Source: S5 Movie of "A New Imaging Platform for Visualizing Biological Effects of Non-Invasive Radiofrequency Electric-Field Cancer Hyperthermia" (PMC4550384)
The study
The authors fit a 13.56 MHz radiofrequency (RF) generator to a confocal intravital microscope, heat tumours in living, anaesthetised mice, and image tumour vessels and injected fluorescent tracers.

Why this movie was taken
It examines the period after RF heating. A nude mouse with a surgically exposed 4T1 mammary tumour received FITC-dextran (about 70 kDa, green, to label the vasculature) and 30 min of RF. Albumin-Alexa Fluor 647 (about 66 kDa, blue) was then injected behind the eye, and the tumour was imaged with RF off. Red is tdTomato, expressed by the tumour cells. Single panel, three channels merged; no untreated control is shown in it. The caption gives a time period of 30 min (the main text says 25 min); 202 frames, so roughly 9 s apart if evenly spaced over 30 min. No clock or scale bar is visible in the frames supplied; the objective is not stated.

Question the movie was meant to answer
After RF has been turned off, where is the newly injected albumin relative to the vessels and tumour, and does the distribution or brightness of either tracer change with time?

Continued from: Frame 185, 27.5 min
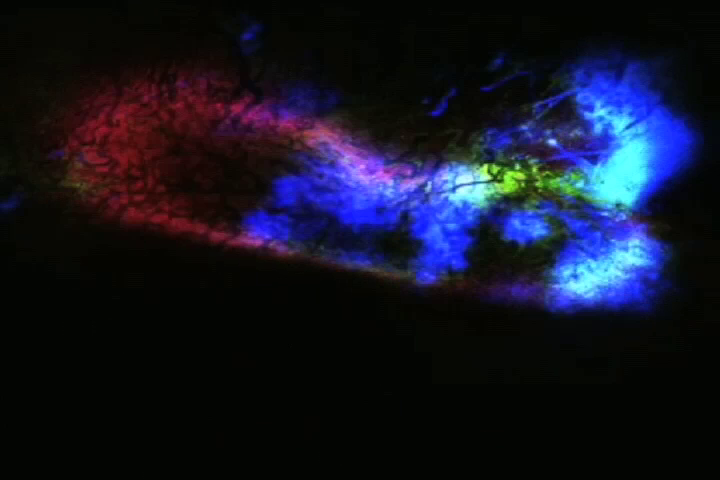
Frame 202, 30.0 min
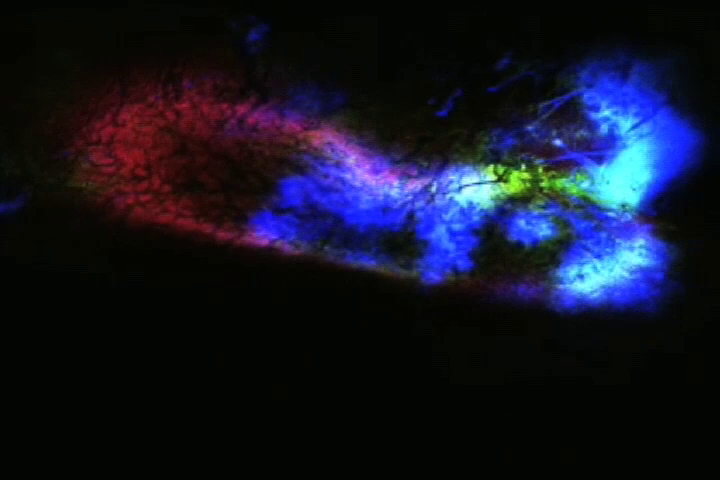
The tumour is holding both tracers broadly where they already lie, with no clear washout over about 2.5 min. The plane probably creeps slowly toward the tumour's top again: the tdTomato outline draws in, dextran fades by about 15% in the body of the curved outer patch and brightens by a similar amount in the neighbouring wedge, and the albumin foci in the tdTomato-rich tissue widen by about 13%. Slow albumin entry could contribute to that last change, but it cannot be separated from depth here. Brief tissue motion near 27.9 and 29.6 min leaves the overlap at the patch base almost unchanged, which fits large tracers trapped in poorly drained interstitium or nearly stagnant vessels, although saturation could hide slow gain.

The tdTomato mesh now closely matches that at about 9 to 10 min, allowing a fairer comparison. At this similar plane, albumin has since filled the late focus and strengthened the lower-margin and border foci, while the far interior has gained none. Delivery to the tumour margin was therefore real, and the interior stayed poorly supplied for some 20 min.

The fine dark branches across the dextran-rich tissue and outer patch still have not filled with albumin. Closed vessels or fibres look more likely, though blood absorbing light above the plane remains possible. Without a control, none of this can be credited to RF.

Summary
Blood delivers large tracers to this 4T1 tumour unevenly, and tissue beyond leaky vessels probably traps them. At 0.0 min, dextran already filled diffuse patches beside the tdTomato-rich mass, while newly injected albumin marked thin tracks and patches at the opposite end. Over the first 15 min, albumin built up in these patches and at separate foci: by the border from about 1.2 min, closer to the tumour mass from about 3.5 min, and within its margin from about 7.5 and 11.6 min. Separate, staggered foci suggest local leakage or slow vessel filling more than one diffusion front. The foci went on gaining albumin more slowly until about 25 min. Throughout, the tissue slid sideways and the plane probably crept toward the tumour's top, with steps in depth or tilt near 16.4, 26.0 and 27.3 min; the last two probably include refocusing. At 30.0 min albumin occupied broad deposits, neither tracer showed clear washout, and most of the tdTomato-rich interior remained albumin-poor.

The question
Partly answered. Albumin lies in a few thin tracks, but mostly in broad deposits at the perfused end and bordering the tdTomato-rich mass, overlapping dextran only in places (0.0, 18.8, 30.0 min). Its distribution and brightness clearly increase. The best evidence compares similar planes of the tumour mass: 2.4 to 3.3 with 26.3 min, and 9 to 10 with 30.0 min. The marginal foci fill, while the far interior gains nothing visible. Dextran stays roughly in place until about 16 min; its abrupt losses and returns (16.4, 26.0 to 27.5 min) follow depth, so clearance cannot be measured. Its signal in the curved outer patch is about twice as strong at 27.5 as at 2.4 to 3.3 min, which may be further leakage or a tilted plane. Diffuse deposits suggest leakage, but without a vessel-wall marker, pooled plasma remains possible. Without an untreated control or pre-RF albumin images, no effect can be assigned to RF.

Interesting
Albumin foci appear one after another at separate sites. This could mean that individual vessels open or leak at different times. Creeping depth blurs the exact onsets, but the foci also stand out when a similar earlier plane is regained (26.3, 27.5 min), so they did fill. Moderately sure of the staggered onset, less of the cause; track labelled red cells and a vessel-wall marker in repeated z-stacks.

Fine dark branches crossing tracer-rich tissue never visibly fill with albumin (3.4, 30.0 min). They could be vessels closed to plasma, fibres, or vessels whose blood absorbs light. Fairly sure they are fixed structures, unsure which; combine endothelial labelling, collagen second-harmonic imaging and red-cell tracking.

The richest tracer deposits lie where tdTomato is weak, already visible with dextran at 0.0 min. This could mean that tracers collect in host stroma or dying tumour tissue, while dense tumour cells leave them little space. Moderately sure of the pattern at these planes, though depth and unequal light penetration contribute; section the imaged tumour and stain for tdTomato, CD31, collagen and cell death, with sham-heated controls.

